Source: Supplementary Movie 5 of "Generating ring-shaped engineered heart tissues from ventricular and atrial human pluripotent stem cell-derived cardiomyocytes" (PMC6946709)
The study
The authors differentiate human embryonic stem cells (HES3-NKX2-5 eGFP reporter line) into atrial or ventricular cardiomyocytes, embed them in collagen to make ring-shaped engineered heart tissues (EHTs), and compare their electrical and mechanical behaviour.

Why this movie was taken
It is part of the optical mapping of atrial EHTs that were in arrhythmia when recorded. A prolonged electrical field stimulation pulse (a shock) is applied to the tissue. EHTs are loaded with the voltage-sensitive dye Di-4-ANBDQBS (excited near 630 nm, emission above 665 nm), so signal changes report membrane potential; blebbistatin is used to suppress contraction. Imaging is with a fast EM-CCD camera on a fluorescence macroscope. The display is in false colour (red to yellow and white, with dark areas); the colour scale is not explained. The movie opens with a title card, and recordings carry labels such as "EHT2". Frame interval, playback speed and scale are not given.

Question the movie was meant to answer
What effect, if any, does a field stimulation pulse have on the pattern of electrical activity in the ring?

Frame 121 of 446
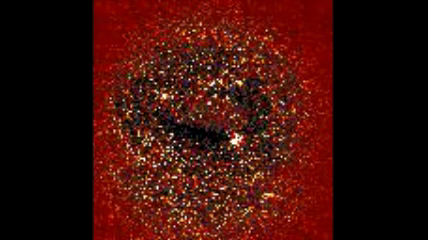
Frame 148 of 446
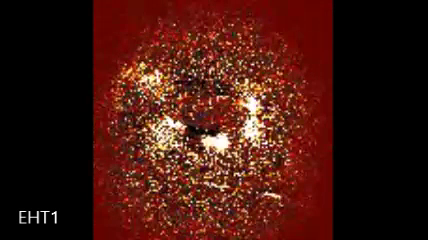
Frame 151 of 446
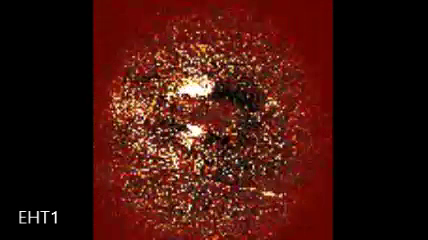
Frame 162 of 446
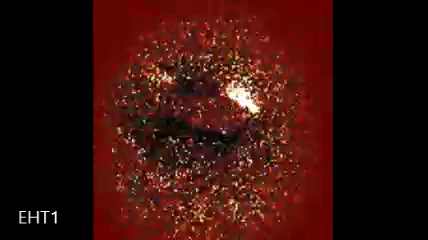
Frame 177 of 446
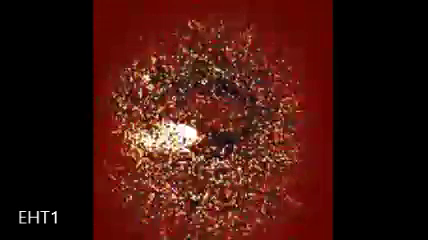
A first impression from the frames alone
The first EHT1 tissue frame may follow an unseen pulse, so the rapid source may be a post-shock survivor or restart. Frames: the outside line flares at 148, 178 and 208 and is already bright but fading at 121. A fixed 30-frame train would put an earlier pulse near 118, just before tissue appears. Frame 121 resembles frames three frames after later pulses, especially 181, with a dark near-side strip and mostly speckled tissue. The clear difference is a compact bright spot at the right end of the near side. By 127 most of the ring is dark while activity leaves this spot, and the far side first fires only near 134. Inference: an earlier pulse may have reset most of the ring, and this spot either escaped it or fired first afterwards and rebuilt the rapid rhythm. EHT1 would then show one failed pulse followed by a successful one, and frames 125-149 would not be the untouched baseline arrhythmia. The 118 pulse itself is not seen.

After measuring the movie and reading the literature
Heart-ring "arrhythmia" clip likely starts after a shock
In a movie of one lab-grown human atrial ring being shocked back to normal rhythm, a line that lights up with each shock is already fading in the first tissue frame and most of the ring is briefly silent, so the stretch shown as arrhythmia probably follows an earlier, off-screen shock that did not stop a small fast-firing source.

First, what cannot be tested: the supposed pulse precedes the first tissue frame, and no trigger record or raw data is available. Everything below is from one ring.

The best witness is a thin line in the bath. It brightens at frames 148, 178 and 208, 3 of 3 exactly 30 frames apart, and fades over several frames. Two of the three flares coincide with whole-ring activation. In 2 of 2 spontaneous beats it barely moves, apart from a smaller rise in one frame, 233, so it mainly reports pulses. In frame 121, the first tissue frame, it is already bright and fading: z = 5.7, 4.0, 2.7, 0.9 over four frames. Its tail puts the pulse at 113-117, slightly earlier than the 118 expected from a 30-frame train.

The tissue agrees. From 121 to 123, 25 of 28 sectors outside the source dim together. The same measure gives 28 and 27 of 28 after the two visible whole-ring pulses, and never more than 23 of 28 in 23 arrhythmia frames. Five of five source firings from 125 on reach the left and far left; the one due near 119 reaches neither. The far side is silent until 134-138, although later waves come every 7-9 frames. The claimed likeness of frame 121 to 181 did not hold as a specific match; frame 122 does match post-pulse frames.

An earlier pulse is therefore very probable (0.9), and that it activated most of the ring while the source survived or restarted is probable (0.75). Survivor, restart, or induction by the pulses themselves cannot be separated. The source has a six-frame period with opposite sides about three frames apart, which suggests a small re-entrant loop but does not prove one.

The paper describes a prolonged pulse and 86.6% success. Its Fig. 4d is built from this stretch, and the panel labelled arrhythmia at 280 ms contains the stimulus line and matches frame 148. At least one pulse frame is thus inside the displayed arrhythmia. Panel times and matching frames are uneven, so absolute times are uncertain.

After 148 the source fires last at 149-150, and residual far-side waves end by 171, before the bright pulse at 178. That is one event, and coincidence is possible.

Failed shocks with surviving or re-initiated re-entry are known in rat atrial monolayers (PMC4613729). What is left is a probable single human instance and a caution about the baseline of this clip; the untrimmed recording would settle it.

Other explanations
1. First-frame, codec or fade artefact makes the line at 121. Against: hard cut, same place and shape as later, decay over three frames, shifted masks null. Some general brightening at the opening frame exists, but the annulus drops only 2.3 against 16.8 in tissue. About 0.06.

2. No pulse: ordinary onset or intermittent block explains the silent ring. Explains the missing wave; not the line, nor 25 of 28 sectors dimming together. About 0.07.

3. The pulse (or pulse train) created the source, with no arrhythmia before it. Fits these frames as well as restart; contradicted only by the paper's account of spontaneous arrhythmia. About 0.15, inside the restart class.

4. The line is tissue or bath motion unrelated to pulses. Against: exact 30-frame timing, coincidence with whole-ring flashes in 2 of 3 flares, no comparable rise in 2 of 2 spontaneous beats. For: at 148 the line flares without a whole-ring flash, and one frame (233) rises to +31. Below 0.05.

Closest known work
PMC4613729 (opened, passages read), the nearest: optically mapped neonatal rat atrial monolayers; weaker shocks fail by incomplete removal of phase singularities, stronger ones by re-initiation after synchronisation. Same: a shock activates large areas and re-entry survives or restarts. Differs: rat, 2D, graded shocks seen directly. Left as new: only a probable single instance in one human 3D atrial ring, with the shock unseen.
PMC13484016 (opened, passages read): human atrial EHT; arrhythmia evoked by field-stimulation bursts and ended by light. No mapped failed shock in the passages read.
PMC5509676 (not opened, abstract opening): human atrial sheets with inducible rotors.
PMC6946709: the source (opened).

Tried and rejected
Frame 121 as a twin of 181: not specific. Pulse exactly at 118 from line decay: fits give 113-117; 118 is only fourth, for one of four profiles. Absolute timing from Fig. 4d: labels and matched frames disagree, so frames are used. A pulse train in EHT2: one ring-wide flash only. Fixed dark level alone as evidence: display contrast drifts, so the falling-sector count was added. Literature searches for the same observation in human atrial EHTs found none.

